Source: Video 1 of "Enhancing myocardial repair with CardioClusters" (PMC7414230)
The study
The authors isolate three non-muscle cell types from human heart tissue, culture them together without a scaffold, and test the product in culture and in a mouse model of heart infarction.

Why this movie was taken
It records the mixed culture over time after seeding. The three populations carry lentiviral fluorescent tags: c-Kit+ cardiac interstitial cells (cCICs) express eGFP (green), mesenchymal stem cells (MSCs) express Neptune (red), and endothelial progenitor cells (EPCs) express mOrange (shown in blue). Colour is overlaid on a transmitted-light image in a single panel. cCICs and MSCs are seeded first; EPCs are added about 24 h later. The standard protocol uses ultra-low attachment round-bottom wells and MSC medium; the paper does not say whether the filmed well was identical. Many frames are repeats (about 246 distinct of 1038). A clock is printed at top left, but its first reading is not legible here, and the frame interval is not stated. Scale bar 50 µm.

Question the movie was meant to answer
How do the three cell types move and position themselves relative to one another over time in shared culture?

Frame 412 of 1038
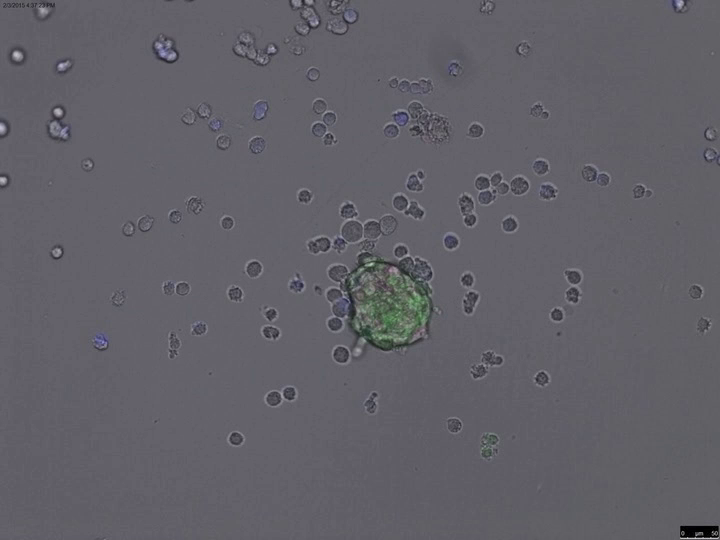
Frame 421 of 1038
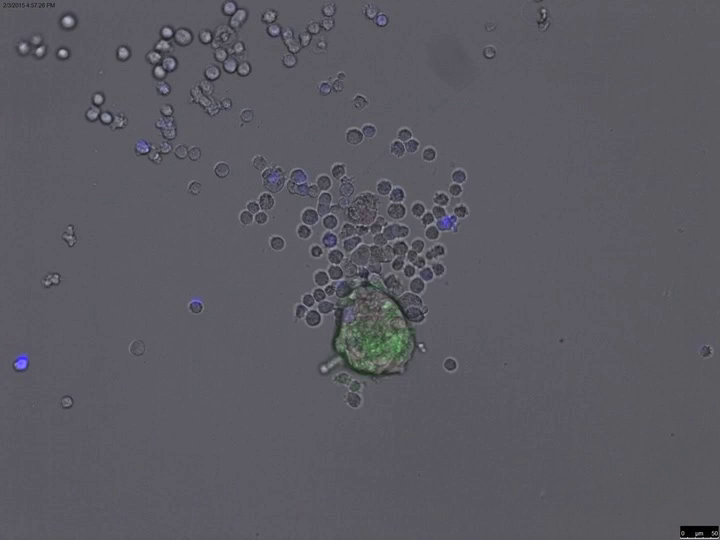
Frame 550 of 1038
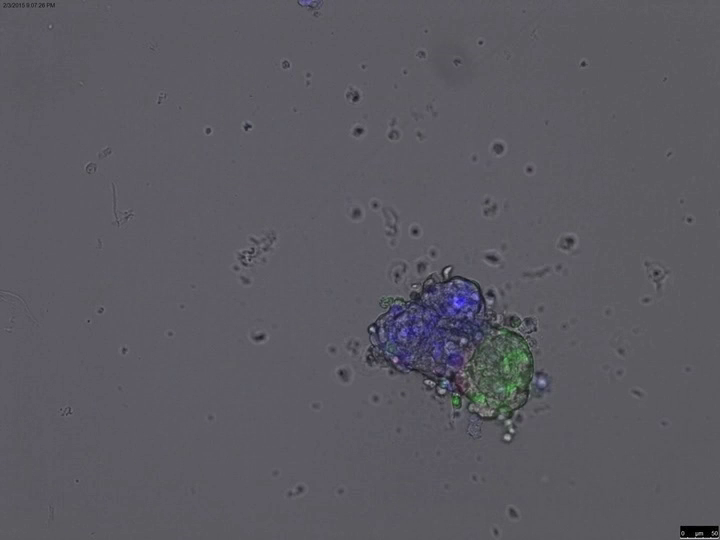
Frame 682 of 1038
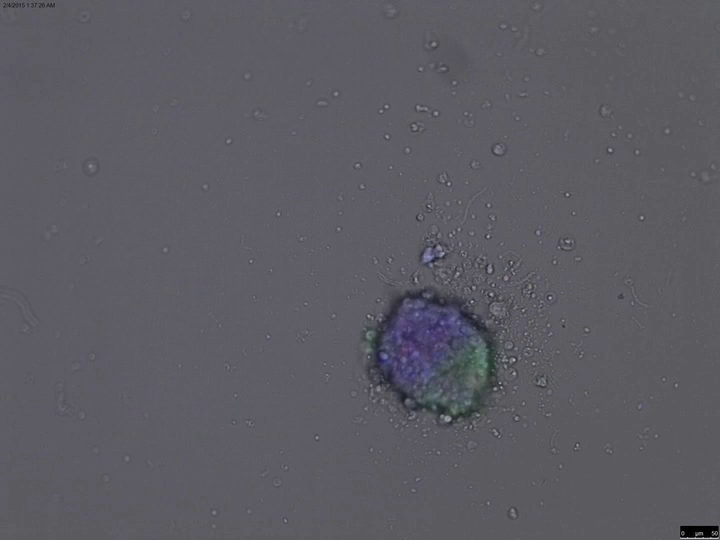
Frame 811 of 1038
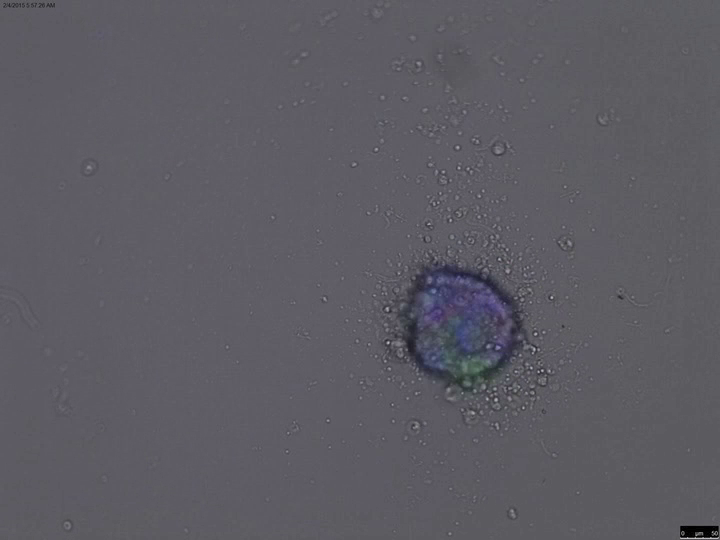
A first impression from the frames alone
Neptune-positive MSC signal appears to leave the cCIC side and enter the EPC tissue while the EPC-cCIC boundary still holds. Seen: before EPC docking, Neptune speckles lie among eGFP inside the first aggregate. At 531-590 they concentrate at the junction. By 679-738 the clearest Neptune tint and patches lie within the mOrange domain, with little left in the eGFP cap, although eGFP and mOrange stay apart until about 682. Inference: MSCs may cross a boundary that cCICs and EPCs do not, as expected if MSCs prefer EPC contact. Known from other work: mesenchymal cells often take up perivascular positions beside endothelial cells. This would be partner-specific invasion rather than bulk mixing. Overlap in projection, the focus change near 679 and dim Neptune are the main alternatives.

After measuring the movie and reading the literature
Red MSC signal enters the endothelial cell mass
In one filmed heart-cell cluster, red mesenchymal cell signal builds up inside the neighbouring endothelial clump over about three hours, but whether those cells leave the green side or prefer endothelial partners could not be shown.

The half of this observation that survives is the arrival. In the one cluster filmed in this seeding order (1 of 1), red MSC signal builds up inside the endothelial progenitor (EPC) mass between about 9:20 PM and 12:30 AM on the printed clock (frames 551-645). Blue pixels in which red clearly exceeds green number 670-1509 in all 8 early frames and 3068-3723 in all 10 late ones, in a shrinking cluster, with the blue level steady over 541-645. Red minus green does not depend on blue, and the focus jump comes only at 655-661. The deep band rises too, though not smoothly: 1.9, 2.7, 5.3, 2.7.

The other half, departure from the cCIC side, is not shown. Adding 4-8 grey levels of blue haze to pre-shift frames reproduces much or all of the apparent shift in red share and red centroid, so I withdraw both as evidence. The greenest part of the cap keeps its green-minus-red value while gaining blue, and its fine red texture does not decline. EPCs spreading over the cap would do that.

Could envelopment alone explain the arrival? Before docking the core had only 235-308 pixels with red above green, against 3723 at 641; a blue veil over that core would bring green with red. Bleed-through is unlikely at a steady blue level, though some early ratios (0.079 at frame 481) overlap the late ones. In-plane rotation is small until 661; out-of-plane rotation is untested. MSC entry into the EPC domain is therefore the best reading, about 0.7.

The cause is untested. Partner preference predicted that MSCs in Video 2 would overlap EPCs more than cCICs; an area-matched test gave 1.79 against 1.97 times chance, which does not support it. My earlier colour counts and correlations pointed the other way but are confounded. After haze correction red lies near the cluster centre, which suits the authors' centre-seeking account equally well or better.

The paper reports central MSCs and EPC envelopment (Fig. 1) and does not, in what I read, describe MSC entry into the EPC mass. Supplementary Fig. 2e could not be opened. MSC invasion of endothelial spheroids is already known (PMC6461701). What is new is small: a cardiac case in which the MSCs start inside another aggregate. Optical sections of nuclear-tagged MSCs, and a second batch of cCICs in place of EPCs, would decide it.

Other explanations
1. MSCs go to the centre of the enlarged aggregate (the authors' hypoxia idea). For: the haze-corrected red centroid lies about at the cluster centre (0.60-0.69 vs 0.60-0.63, frames 641-655, 4 levels removed); the paper finds MSC cores in either order. Against: no oxygen or position test here. As driver: 0.45.
2. EPCs spread over the core, the authors' envelopment. For: paper text; green territory shrinks and the cap gains blue. Against: a blue veil over the old core would carry green with red, and the undocked core hardly had red above green. It probably happens too, and explains the apparent emptying of the cap; as the whole explanation of the EPC-side gain 0.15. It would need red and green to have sorted inside the core, which is not excluded.
3. mOrange bleed-through. Against: R-G rises at flat blue. Against that: deep-band R-G/B-G ratios overlap partly, 0.079 at 481 and 0.090 at 535 near the cap, against 0.055-0.145 deep at 601-651, and R-G against B-G slope within blue rises 0.05-0.08 -> 0.23. A fixed bleed would not change slope. 0.07.
4. Focus change: contaminates 661-738, cannot cause the gain to 655.
5. Rotation. In plane the green-blue axis wanders 171-210 degrees over 495-661 and turns strongly only later. Out-of-plane rotation untested, 0.1.

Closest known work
Nearest: PMC6461701 (passages read): endothelial and neural spheroids fused with MSCs; MSCs move to the centre and invade the endothelial and neural spheroids, possibly through CXCR4. Same: three cell types, MSC entry into an endothelial aggregate, and also a move to the centre. What is left as new: cardiac cells, and MSCs that start inside another aggregate, with 10-min time course, in one cluster.
PMC8596109 (passages read): MSCs migrate far into the adjacent spheroid, chondrocytes mostly static. PMC5929561 (passages read): cardiac fibroblasts enter myocyte spheroids, not the reverse. PMC6315484 (passages read): MSCs but not dermal fibroblasts support endothelial networks in mixed spheroids. PMC2527820 (passages read): MSCs enter mixed tumour/fibroblast/HUVEC spheroids within 5 h. PMC11219904: listing only.

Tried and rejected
Red share by territory and red centroid: reproduced by 4-8 levels of blue haze, withdrawn. Overshoot of the cluster centre: withdrawn for the same reason. Red centroid from the green pole is noisy (60-90 px already at 495-575). Mean R-B in green territory: confounded by haze and territory shrinkage. Fine red contrast in the cap: no decline. Video 2 magenta versus yellow pixels (19,077 vs 3,158) and correlations: confounded by min-subtraction and fading green; the area-matched version shows no preference, though shared brightfield texture raises all its values. Boundary zero crossing failed in several frames. Frame 415 segmentation failed.

